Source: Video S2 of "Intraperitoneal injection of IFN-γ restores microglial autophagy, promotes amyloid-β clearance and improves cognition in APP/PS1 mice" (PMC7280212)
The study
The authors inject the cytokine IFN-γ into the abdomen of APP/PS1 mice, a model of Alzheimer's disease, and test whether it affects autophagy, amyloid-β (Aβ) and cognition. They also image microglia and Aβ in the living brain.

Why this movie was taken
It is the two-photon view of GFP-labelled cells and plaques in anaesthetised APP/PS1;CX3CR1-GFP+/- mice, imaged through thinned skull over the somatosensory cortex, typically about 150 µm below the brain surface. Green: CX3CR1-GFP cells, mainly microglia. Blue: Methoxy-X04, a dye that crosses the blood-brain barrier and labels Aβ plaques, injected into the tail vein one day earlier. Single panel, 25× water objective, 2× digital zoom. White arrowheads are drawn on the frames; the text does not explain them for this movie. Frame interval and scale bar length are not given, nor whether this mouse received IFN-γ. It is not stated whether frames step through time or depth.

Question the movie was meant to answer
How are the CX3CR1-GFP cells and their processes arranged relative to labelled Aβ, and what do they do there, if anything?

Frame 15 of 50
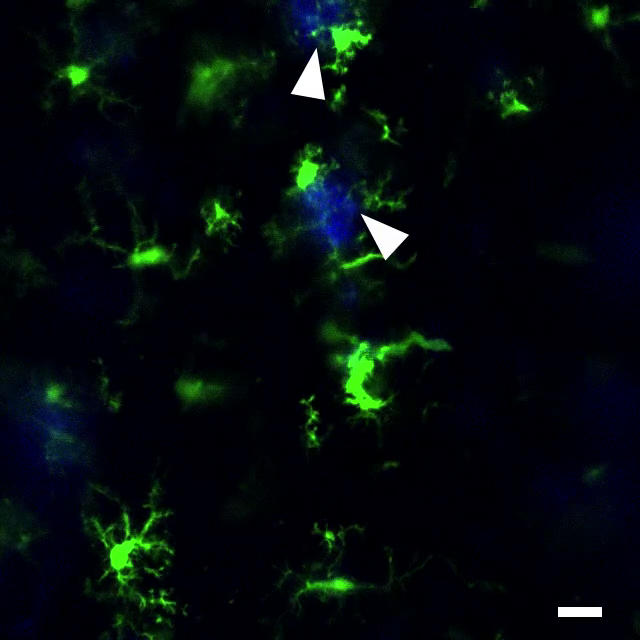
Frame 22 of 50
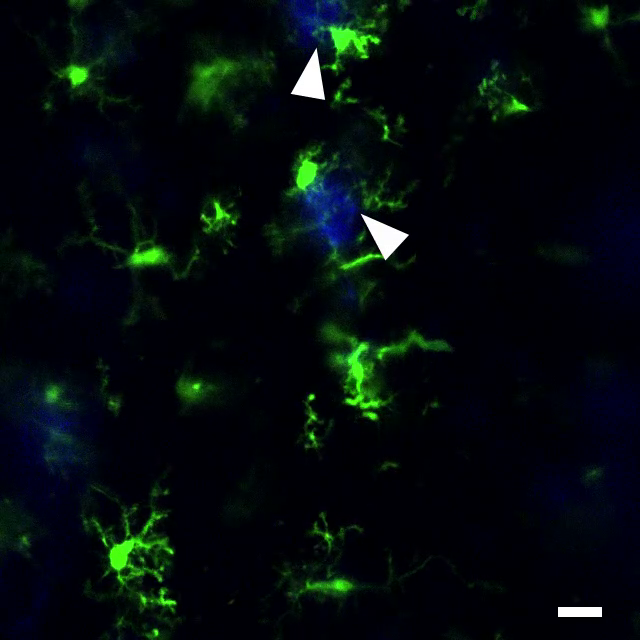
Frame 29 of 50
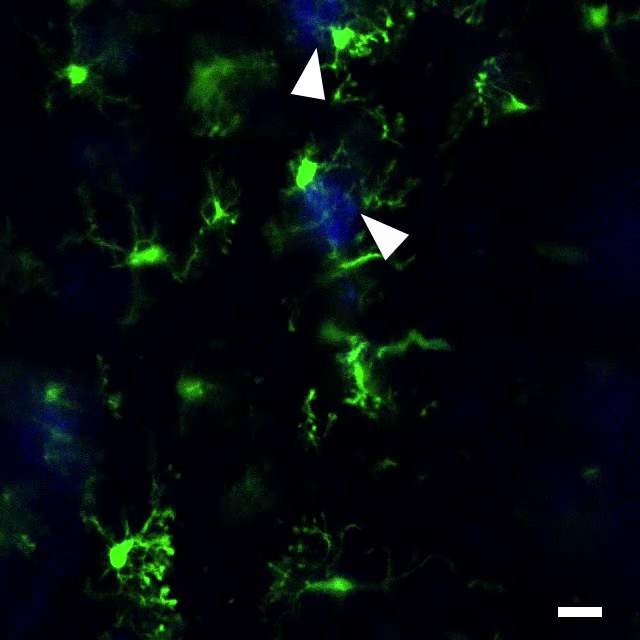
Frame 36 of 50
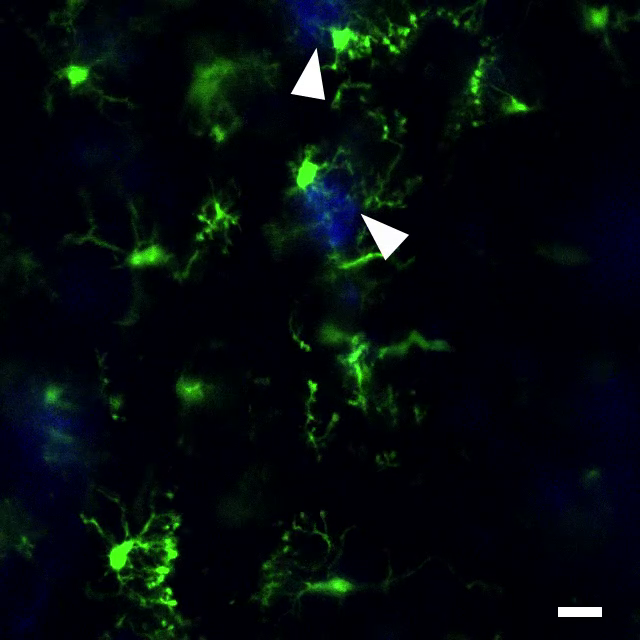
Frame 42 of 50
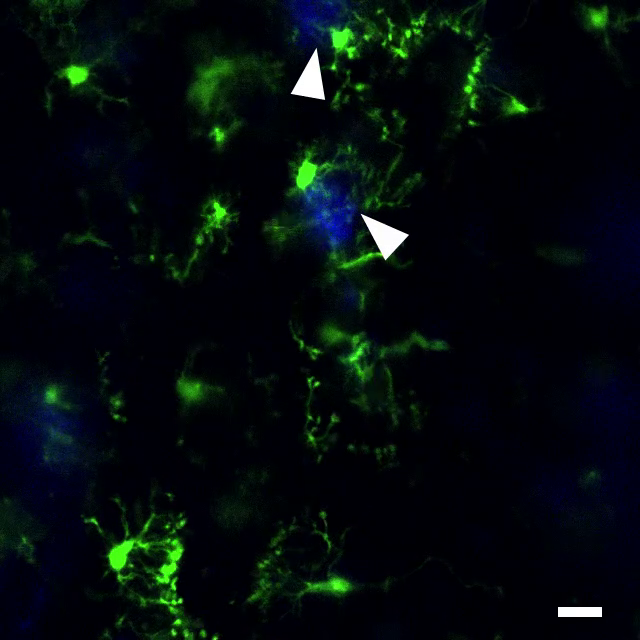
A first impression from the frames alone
The growing mesh at the central plaque may face a shared unlabelled target rather than its Aβ. Seen: branches of the upper plaque's cell grow away from its deposit, the fringed cell's tips form a line facing them, and from about frames 29-50 the strands at the central plaque multiply mainly along its upper and far edges, many pointing outward beyond the Methoxy-X04 area. Together they border one dark area on three sides. My notes treated the mesh as activity beside Aβ. Inference: plaque-associated cells may be responding to the same non-plaque cue as the fringed cell. If so, counting more processes near a plaque would overstate plaque-directed behaviour, which bears directly on the movie's question.

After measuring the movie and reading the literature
Microglia near plaque grow toward unlabelled spots
In one living Alzheimer's-model mouse brain, immune-cell branches close in on two dark unlabelled spots rather than on stained amyloid, and at one of three plaques the green cell coverage falls while branches grow away from it.

Microglia send processes quickly toward damage or released nucleotides, and in plaque-bearing mice this response is reported to be weakened. The first reader proposed that the mesh growing at the central plaque faces a shared unlabelled target. The key test of that claim did not support it: mesh strands do not move measurably toward the dark area (41 moving patches, cosine -0.16, CI spanning zero), and tissue between the plaques tends to move toward the central plaque. What survives is narrower.

Convergence itself is real. The field does not drift sideways. At upper right, 79% of 135 moving patches head toward a dark area bordered by the upper plaque's cell and the fringed cell. This site is plain by eye and in kymographs, but its inward flow is not exceptional across the whole field (p=0.65). A second site at lower left, missed by the first reader, is stronger: 91% of 115 moving patches, and it passes the field-wide test at p=0.003. It starts later and has no arrowed plaque beside it. None of three plaque positions acts as a flow target.

At one of three plaques, the upper, bright green over the deposit falls from about 220 pixels to 33 while growth on the far side rises more than tenfold. Most of the early loss occurs while the soma is still at its largest, and the plaque's blue pattern holds. Yet the soma later shrinks to a third, and a nearby branch dims, so depth change or thinning may explain part. The other two plaques show a late partial fall and no change. Which branches belong to which cell was not traced in depth.

At the central plaque, 66-72% of new green lies in the quadrant facing the upper dark area, and green-rich sectors elsewhere gain little. That refutes equal growth on all sides, but placement is not direction.

The likeliest cause is local injury, possibly from imaging: closing fronts, a speed near 1 um/min if Video S1's interval applies, similar to published values, and one soma vanishing over frames 36-39. Cause and signal are untested. No lesion is described, and no glow precedes the convergence.

The paper says cells surround and merge with amyloid and, in what I read, mentions no convergence. Lesion-directed convergence in plaque-bearing mice is known (PMC3620049). Left as new is one cell at one plaque losing coverage while growing elsewhere, in one movie of one mouse. A volume time-lapse with a vessel or ATP reporter would decide it.

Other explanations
1. Plaque-directed activity: about 10% for the upper cell (growth leaves the plaque); about 35% for the central mesh, as local remodelling or growth around invisible halo or dystrophic neurites, since directed motion to the dark area was not found.
2. Depth drift or a cell thinning. Fronts alone: about 10%, because facing cells advance in opposite directions. Loss over the upper plaque: about 30%. For: upper soma's saturated area shrinks from 359 to 127 px, a nearby branch dims from 47 to 24, plaque fine texture falls from 5.8 to 4.5. Against: blue pattern correlation stays at least 0.96, and bright pixels over the plaque had already fallen to 103 by frame 19 while the soma was at its largest (383 px). The blurred plaque makes the blue check insensitive.
3. Convergence onto neurites without injury: about 15%. Published foci are 2-8 um and end within minutes; these fronts border areas tens of um wide.
4. Vessel or microbleed at the dark areas: about 15%; not testable without a vessel label.
5. One-sided mesh from cell placement or the drawn arrowhead: about 15%. The arrowhead is masked and hides part of the lower right, but green-rich sectors elsewhere gained little or nothing.

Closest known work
NEAREST: PMC3620049 (opened): APPPS1;Cx3cr1-GFP mice, Methoxy-X04, two-photon; processes move toward a deliberate laser lesion, strongly reduced with plaques. Left as new: no lesion is described here, and at one plaque coverage falls while far-side branches grow toward a dark spot.
PMC7189379 (opened): attenuated lesion response in AD-like mice; 0.88 um/min in resident cells; no plaque-contact trade-off in the passages read.
PMC6513965 (opened): photodamage-directed process ring with constant speed, ablating a single microglial cell; no amyloid.
PMC5237828 (opened): spontaneous process convergence, increased after seizures; smaller and briefer.
PMC11300572 (opened): motility proteins near plaques in human tissue; not live convergence.
PMC10929239 (abstract only): injury- and Abeta-directed behaviour in APOE slices. A 2016 paper on plaque-associated microglial motility is recalled only; search 17 did not return it.

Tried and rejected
Strand orientation: failed on known fronts. Optical flow in the mesh: near zero. Kymograph on the mesh's soma side: stuck reading. Left-field tracking control: only 9 moving patches, pointing away from the focus (-0.81), too few to use. Burn glow before arrival: none. One field-wide target: rejected, two sites about 248 um apart (field scale by the bar) with different onsets. Mesh growth equal on all sides: rejected. Field-wide significance of the upper site: not reached. Plaque coverage loss as a general rule: rejected, 1 of 3 plaques.

